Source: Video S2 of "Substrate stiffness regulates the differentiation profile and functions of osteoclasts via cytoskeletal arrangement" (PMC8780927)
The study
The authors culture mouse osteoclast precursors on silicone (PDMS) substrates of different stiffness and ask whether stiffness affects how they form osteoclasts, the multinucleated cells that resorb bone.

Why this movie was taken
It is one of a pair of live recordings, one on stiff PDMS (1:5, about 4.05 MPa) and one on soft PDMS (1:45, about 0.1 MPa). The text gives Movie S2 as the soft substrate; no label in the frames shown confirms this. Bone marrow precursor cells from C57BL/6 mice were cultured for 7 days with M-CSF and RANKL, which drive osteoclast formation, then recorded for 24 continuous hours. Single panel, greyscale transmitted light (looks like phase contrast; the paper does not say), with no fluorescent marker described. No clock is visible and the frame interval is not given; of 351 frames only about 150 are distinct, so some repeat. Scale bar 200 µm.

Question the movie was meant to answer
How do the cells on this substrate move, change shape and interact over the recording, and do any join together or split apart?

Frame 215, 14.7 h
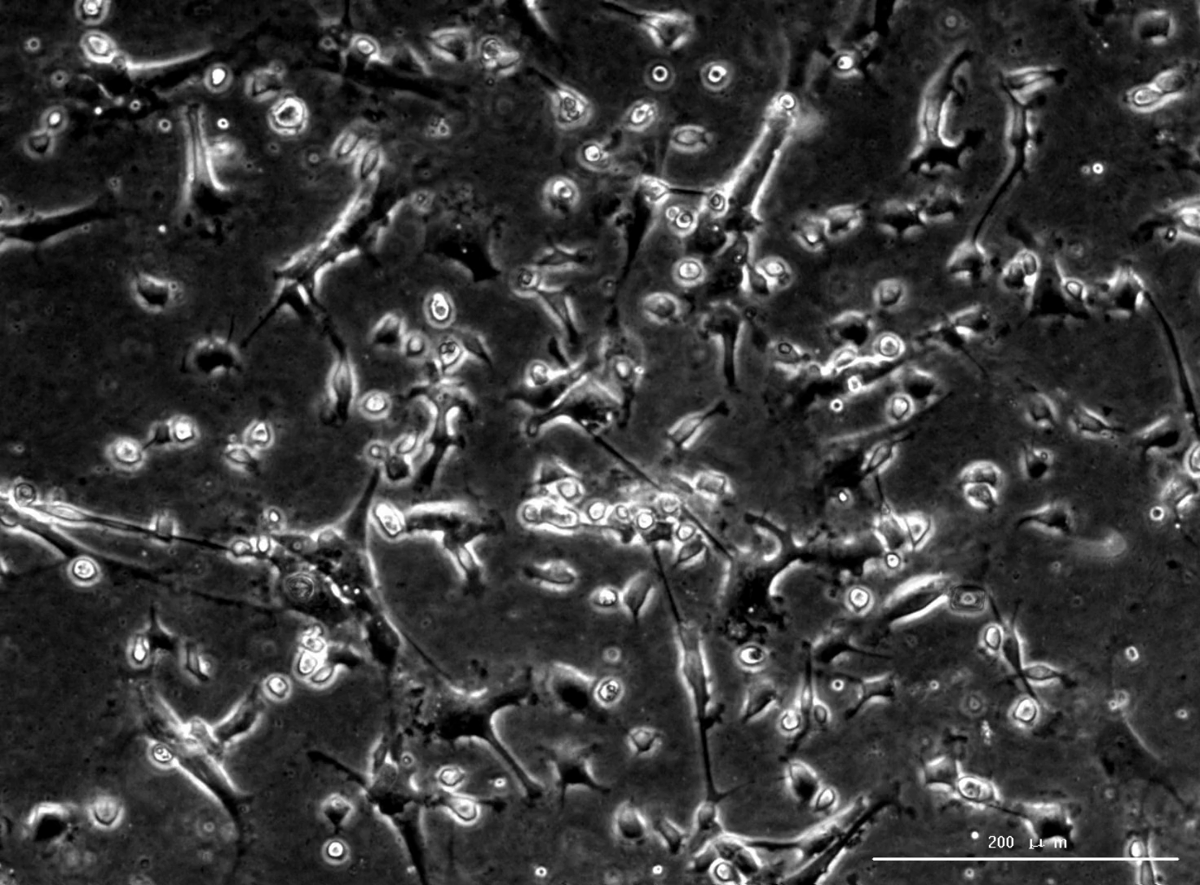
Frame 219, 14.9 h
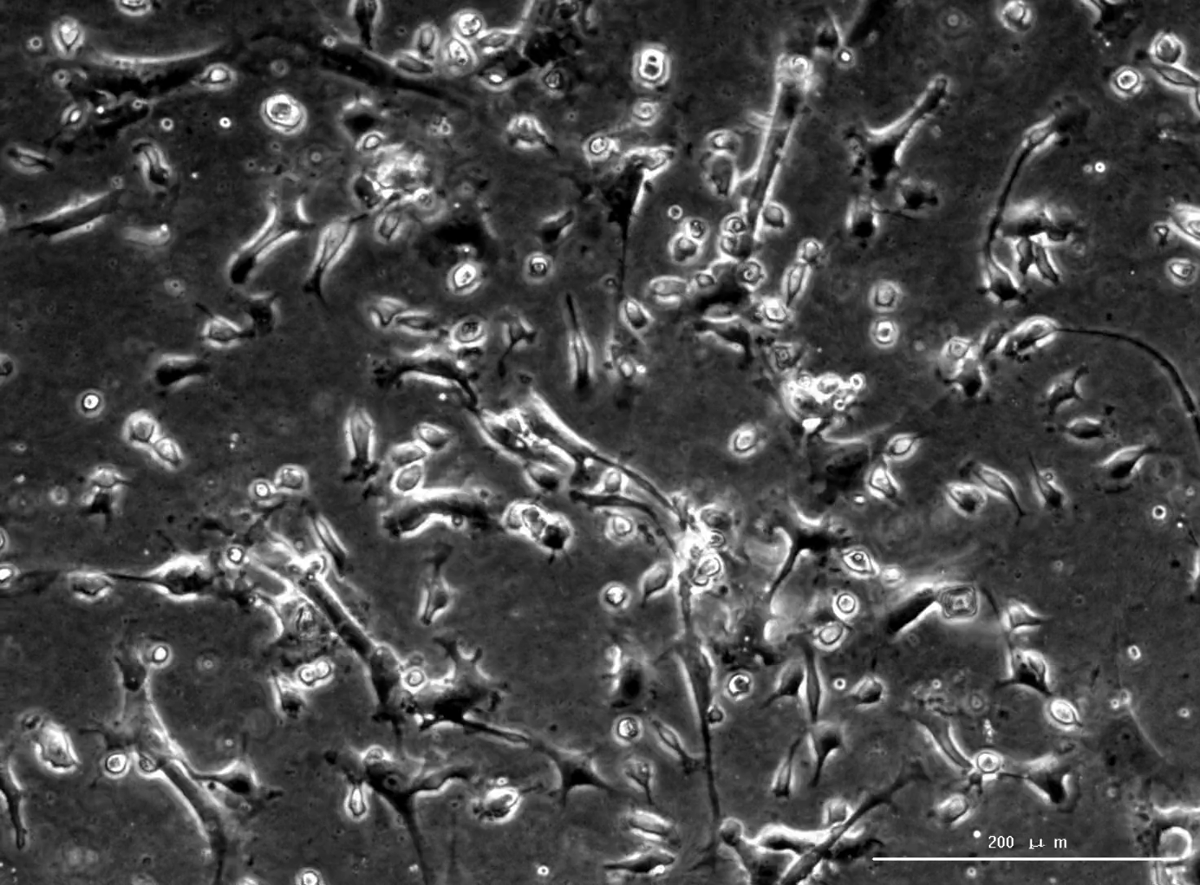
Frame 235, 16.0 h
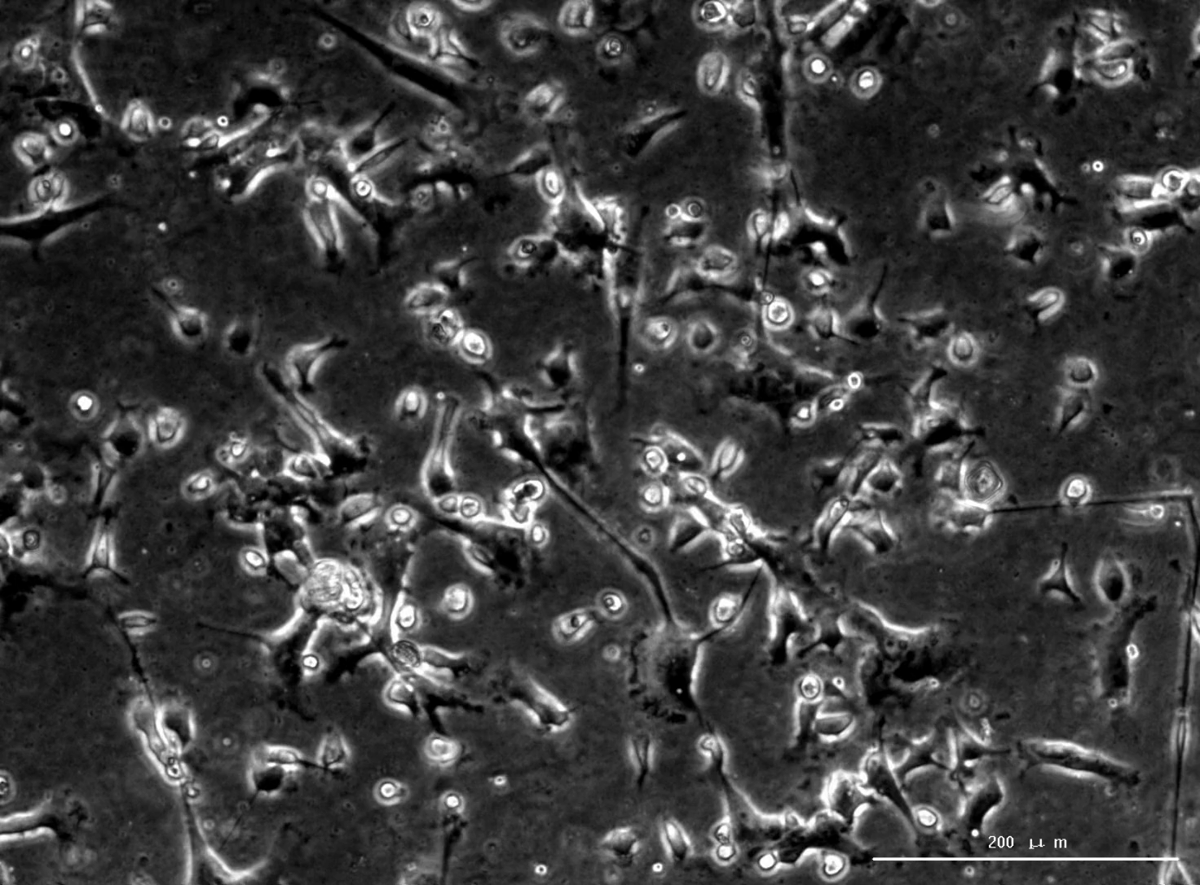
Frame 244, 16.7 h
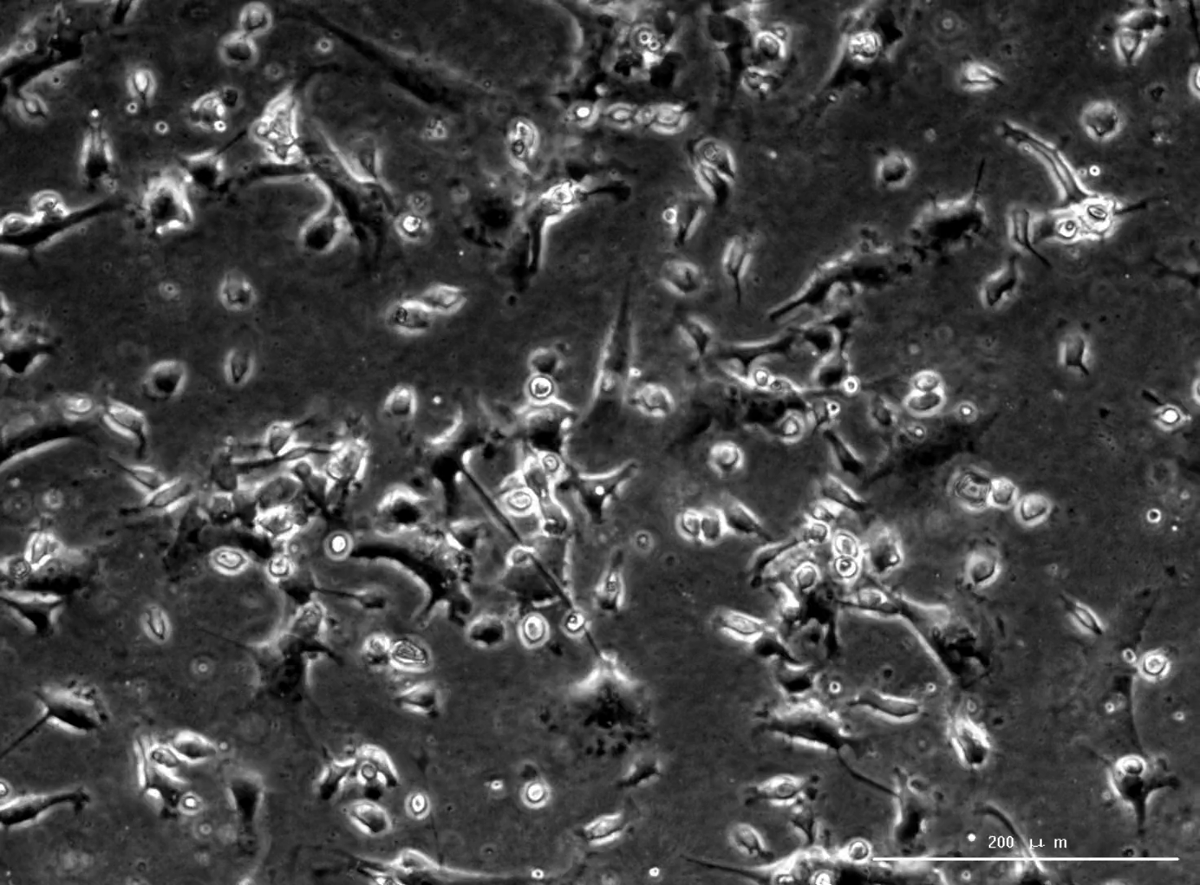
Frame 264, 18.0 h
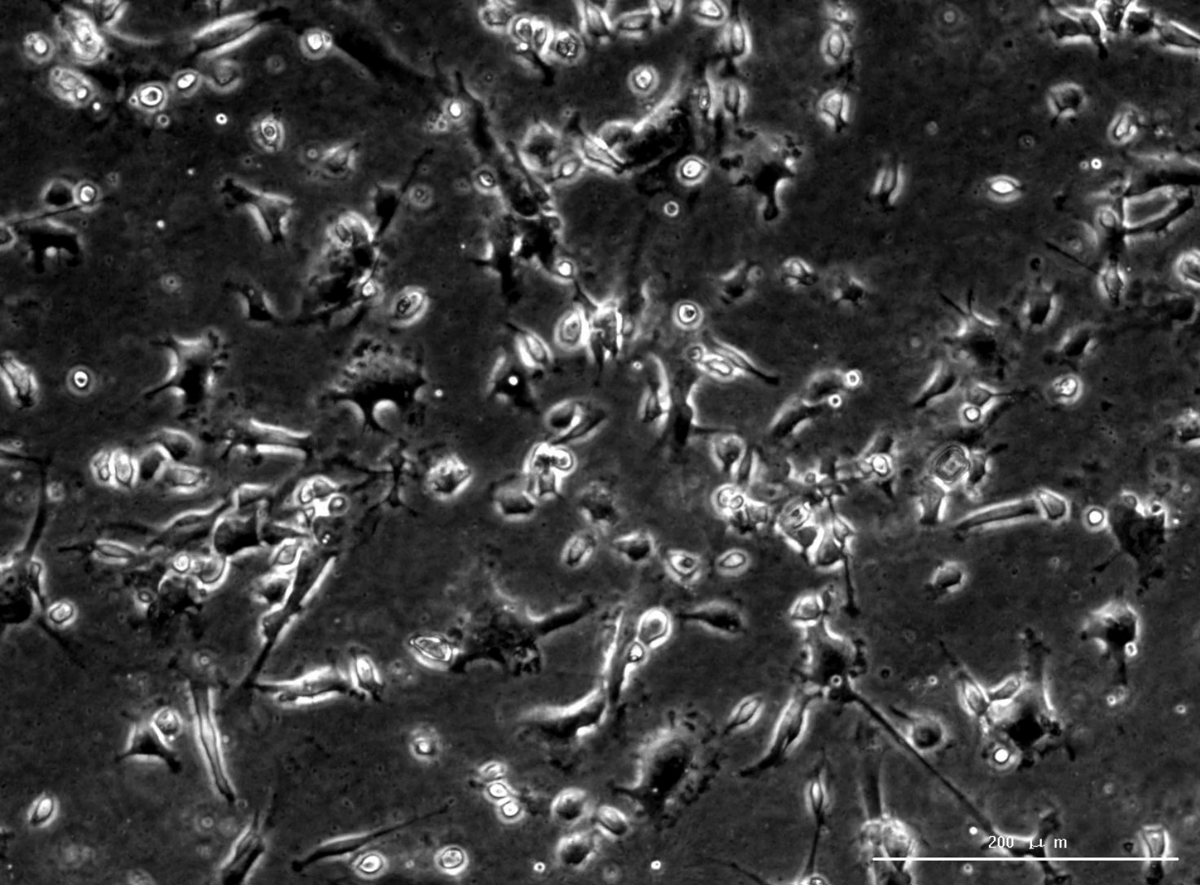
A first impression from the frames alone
A stretching shaft between two granular bodies carries rounded cells, then is lost: best fission candidate. Seen: a single taut shaft links two bodies from about 15.3 h, lengthens from about 150-160 to 200 µm, and bears small rounded cells at 16.5 and 17.1 h. It is absent at 17.8 h, and two separate granular bodies remain. Known: osteoclast compartments in other cultures separate on thin tubes that break, often where a small mononuclear cell crosses (PMC3349023, cited in the notes). Inference: this may be fission. The parting itself falls between images, and two adhering neighbours letting go would look the same.

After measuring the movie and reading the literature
A thread between two bone-eating cells disappears
On a silicone substrate, two osteoclast-like cells stay linked by a thin thread for hours and then part, but with one image every 20 minutes this single event cannot show whether one cell split or two touching cells let go, and the paper's own figure already marks this pair as splitting.

Whether this is fission cannot be decided: it is one event, unlabelled, with an image every 20.6 min, and the tests for shared cytoplasm, nuclei and the moment of breaking cannot be run.

Osteoclasts form by fusion, and can split when compartments draw apart on thin tubes that break (PMC3349023). The first reader proposed one long central shaft as the best candidate for such a split.

What is seen: a straight dark shaft links a compact upper cell to a granular lower cell in 7 consecutive images from 15.3 to 17.4 h, two of them partly covered by rounded cells, and is absent in the next 4. Drift and repeated frames are excluded. Two details needed correcting. Its length goes 149, 143, 127, 153, 148, then 194 µm, so it shortens as well as stretches. And links between apparently the same pair are already visible in 6 of 7 images from 12.9 to 14.95 h; in the seventh, 219, continuity is hidden or absent.

What is inferred: I slightly favour two cells losing contact (about 50%) over fission (about 38%). The granular cell is about 90 µm from its partner at 8.0 h and meets it later; an automatic tracker agrees with my eye in 16 of 16 images up to 13.2 h. It then fails at 13.6 h and never recovers, so the remaining identity rests on eye, and the partner was not tracked automatically. The cells could also have fused after meeting. Both sides keep a process after parting, and a third granular cell lies across the old path. The same granular cell had a further thread to another cell, lost between 194 and 199. Long lines also vanish elsewhere and in Video S1, but the detector is noisy and 0 of 2 S1 examples viewed was a two-body parting.

The source paper already shows this pair. Figure 2D soft panels match images 184 to 230, star both cells, and put a fission arrow on this shaft at frame 224. Of the four arrows on this pair's link, three are followed by an image in which the link is still visible; one is not. A fifth arrow, on the other thread, is followed by its loss. So an arrow does not by itself mark a completed break, but sometimes one follows. The figure stops before the loss at 260, about two hours later.

What is left as new is only the timing of that loss. Labelled imaging at one image per minute, with dye transfer, would settle the mechanism.

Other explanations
Fission of one cell along a cytoplasmic tube (about 38%). For: compartments moving apart and back, small cells on the tube, loss when longest, all as in PMC3349023; the source authors label the pair so. Against: earlier separate positions (conditional on tracking), no evidence of shared cytoplasm or nuclei, continuity not visible at 219.
Mistaken identity, or overlap by a third cell hiding an intact link (about 11%). For: tracker failure at 199, two possible upper bodies at 249-260, crescent cell on the route at 260. Against: no shaft in 4 of 4 later images; my lower-body position is the strongest local dark body in 9 of 9 images from 215 to 254, although weak at 219 (0.05 against 0.14-0.32).
Encoding, drift or focus artefact (about 1%). Against: a check.
Severing by the crossing granular cell is a sub-version of the first two; its action was not imaged.

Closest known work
PMC8780927 (source, opened): same cells and shaft, labelled fission; later loss not plotted. PMC3349023 (Jansen 2012, opened in passages), the nearest other paper: mouse-marrow and rabbit osteoclasts; compartments linked by thin tubes (to 150 µm in rabbit cells), lengthening and shortening, breaking when thin and long; small mononuclear cells at 98% of separations; re-fusion. Same: geometry, reversible length, small cells on the tube. Differs: multinucleated compartments identified there; plastic or bone, not soft PDMS. PMC3397214 (reply to Pavlos and Ng, opened): fission within a few hours or less; same time scale. PMC8429379 (review, opened in passages): open or closed-ended tunnelling nanotubes between osteoclast precursors, so a link need not share cytoplasm. PMC7938889 (opened in passages): labelled fission in vivo. PMC5532409 (search abstract only): micrometre-wide tubes bridging human osteoclasts. Left as new: only the time of loss of this one link, after the published panels end.

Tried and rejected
Width and seam profile along a minimal-cost path: wandered off the shaft, discarded. cv2 unavailable. Straight-line detector: finds a line on the shaft at 210, 224, 230, 235, 249 and 254 and none on its route at 264-274, but noisy, and its single hit at 260 is the retained upper process. Automatic tracking of the granular body through the whole sequence: succeeded 118-194, failed from 199. Rejected ideas: shaft first appears at 15.3 h; steady lengthening; authors' arrows never coincide with a loss (one does, 194 to 199).

